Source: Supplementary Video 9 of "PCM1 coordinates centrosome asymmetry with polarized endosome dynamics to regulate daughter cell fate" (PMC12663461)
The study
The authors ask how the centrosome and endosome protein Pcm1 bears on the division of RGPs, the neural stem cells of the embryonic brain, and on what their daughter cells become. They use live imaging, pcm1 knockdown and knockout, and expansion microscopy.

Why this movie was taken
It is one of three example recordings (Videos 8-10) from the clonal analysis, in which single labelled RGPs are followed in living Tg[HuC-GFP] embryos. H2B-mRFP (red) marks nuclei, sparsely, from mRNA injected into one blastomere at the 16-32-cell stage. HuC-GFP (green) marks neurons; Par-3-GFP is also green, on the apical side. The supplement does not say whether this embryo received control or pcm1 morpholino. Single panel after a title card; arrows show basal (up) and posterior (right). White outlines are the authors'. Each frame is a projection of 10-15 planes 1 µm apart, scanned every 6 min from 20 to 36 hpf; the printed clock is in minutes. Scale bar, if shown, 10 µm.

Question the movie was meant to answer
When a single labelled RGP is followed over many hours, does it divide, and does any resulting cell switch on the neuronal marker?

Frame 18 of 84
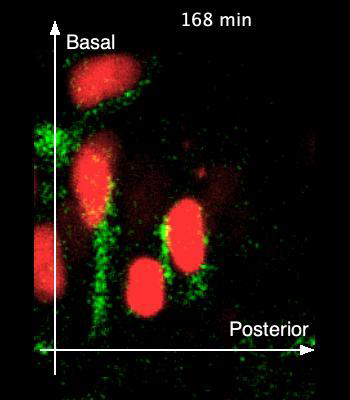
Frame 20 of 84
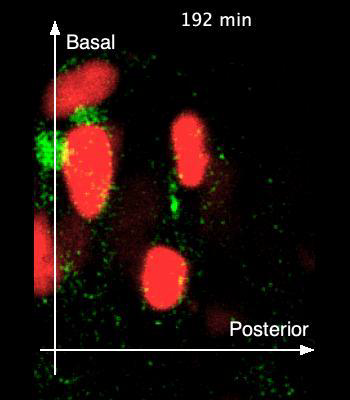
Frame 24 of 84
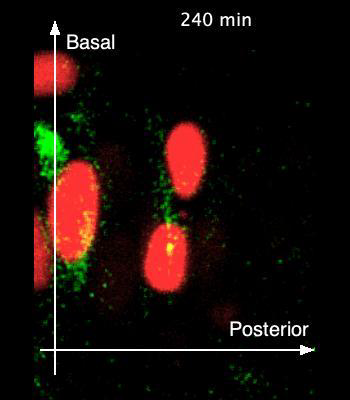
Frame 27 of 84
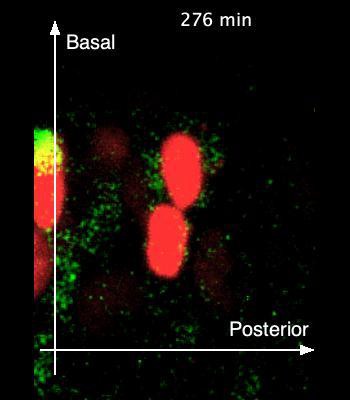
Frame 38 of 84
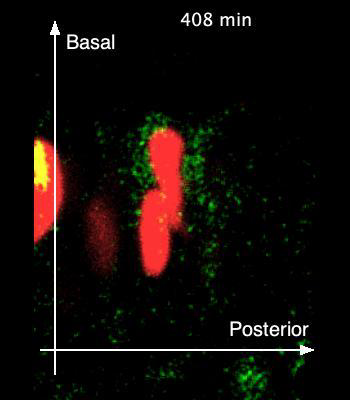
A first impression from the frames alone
P stays undivided for over 13 hours while a nearby cell may divide twice about seven hours apart. P re-forms its nucleus by 168 min and shows no condensation by 960 min. If the dim neighbour's two probable mitoses (about 324 and 756 min) belong to one lineage, local progenitors cycle in roughly seven hours, and P has outlasted that nearly twofold. P could be a slow or arrested progenitor, or an undeclared late-differentiating neuron. The lineage link is a guess, but the comparison bears directly on the label 'progenitor'.

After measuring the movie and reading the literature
Three "progenitor" daughters were never seen dividing again
In two example movies, three of three daughter cells labelled "progenitor" stay non-neuronal and are not seen to divide again, while some neighbours do divide; the filming may simply be too short, and the neighbour thought to divide twice is probably two different cells.

The first reader asked whether the daughter marked P, called a progenitor, outlasts the local cell cycle. Two needed tests fail or cannot be run. The seven-hour neighbour cycle could not be established, and nothing in these movies reports cell-cycle state.

What is seen: P stays undivided. Its mother splits at 144 min, and to 960 min there are two bright nuclei, never three. P lengthens but does not round up; it dips towards the ventricle around 528 min and returns. Red is saturated for ten hours, so chromatin texture is unreadable, but the mother's division and several much dimmer ones are plain. Green in P ends at 34 against 227 in its sister. Earlier bumps to 60-68 coincide with a bright green neuron alongside.

In Video 8, 2 of 2 P daughters are still two nuclei at 972-996 min, while other labelled cells divide at about 216-252 and 348-372 min. Those sisters overlap for long stretches, so that count is less secure. Video 10 has no P. The total is 3 of 3 P daughters in two movies, all chosen examples.

Both neighbour events are real mitoses. But the first division's daughter fades near y=176 at 384 min, and the nucleus that later divides appears 52 px lower at 396, with signal still above it. These are probably two cells.

The clock needs care. Shown frames are 12 min apart, fitting 20-36 hpf, but caption and methods give 6-min scanning. Fig. 3d labels plate and anaphase 60 and 72 min, against 120 and 144 in the movie, and later panels fit no single scale. I favour 13.6 h; 6.8 h is possible.

Is that long? Retinal means are 205 min at 32 C and 533 min at 25 C, another tissue. In wild-type forebrain a 2-h EdU pulse labels about 54% of nuclei, so many cells are cycling; and about 18% of EdU cells are HuC-positive a day later, which weakens the late-neuron reading. Against this, examples followed as two daughters to the end exclude redivision by selection.

The paper defines P as HuC-negative at ten hours and allows unequal proliferative potential. I found no redivision data. The best reading is ordinary: P is a label by exclusion, and filming ended first. Slow cycling, pause or late commitment is untested, and nothing here extends beyond these three cells.

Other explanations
Rivals 1-3 are the possible states behind the best explanation. (1) Slow or paused RGP (about 0.2). For: no division, no HuC, apical dip without division. Against: no marker, no local cycle length. (2) Late neuron or committed cell awaiting HuC (about 0.3). For: slender nucleus beside N; N itself turned clearly positive only about 8-10 h after birth. Against: P green ends at 34; after 24 h chase only about 18% of wild-type forebrain EdU cells are HuC-positive (values read from the plot), so many HuC-negative progeny are not about to turn on HuC. (3) Ordinary progenitor whose next division lies after the end (about 0.45). For: cycle length varies widely; retinal means 205 min at 32 C and 533 min at 25 C; selection of examples. Against: 13.6 h exceeds both, though in another tissue. (4) Light damage (about 0.05): other cells divide as late as 744-756 min. (5) Missed division or swapped sister (under 0.05 in Video 9; less secure in Video 8, where the sisters overlap). Separately: neighbour is one lineage with a 7-h cycle (about 0.25): same column, but 52 px jump and coexisting blobs.

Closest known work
Nearest opened: PMC12663461 (source; passages and Fig. 3): same cells and the HuC-negative definition of P; what is left as new is only that 3 of 3 P daughters in Videos 8 and 9 are not seen to redivide. PMC7538155 (opened, passages): zebrafish retinal cycle 205 min at 32 C, 533 min at 25 C; other tissue, no sister fates. PMC5356445 (opened, passages): zebrafish non-apical progenitors that divide once into two neurons, HuC-positive at division in spinal cord and hindbrain; shows HuC and dividing are not exclusive, not undivided HuC-negative daughters. PMC2791877 (opened, passages): retinal nuclear migration, no cycle length found. Not opened: PMC8589987 (mouse slow-cycling embryonic cells become adult stem cells), PMC11829766, PMC10854430. Dong et al., Neuron 2012 (named in the peer-review file) was not found by search and not read; it may already contain redivision data.

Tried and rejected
(a) Linking the two neighbour mitoses: breaks at 384-396 min. (b) Neighbour brightness as identity: flips with depth. (c) First two-nucleus fit: swapped labels when sisters lay side by side; replaced. (d) Near-duplicate frames: the frame-difference check flagged none. (e) Hidden HuC in P: transient 60-68 bumps only, beside a green neuron. In Video 8 the pair's green reads 56-64 at 816-900 min (37-43 at 648-804), where an unlabelled green neuron overlaps it, and 34 at 972; HuC cannot be read cleanly there. (f) One factor mapping Fig. 3d to the movie clock: 2 fits early panels, not later ones. (g) Chromatin texture: H2B saturated. (h) Overlap tracking of the Video 8 pair: finds the mother's 1-to-2 split (72-96 min) but merges sisters later.

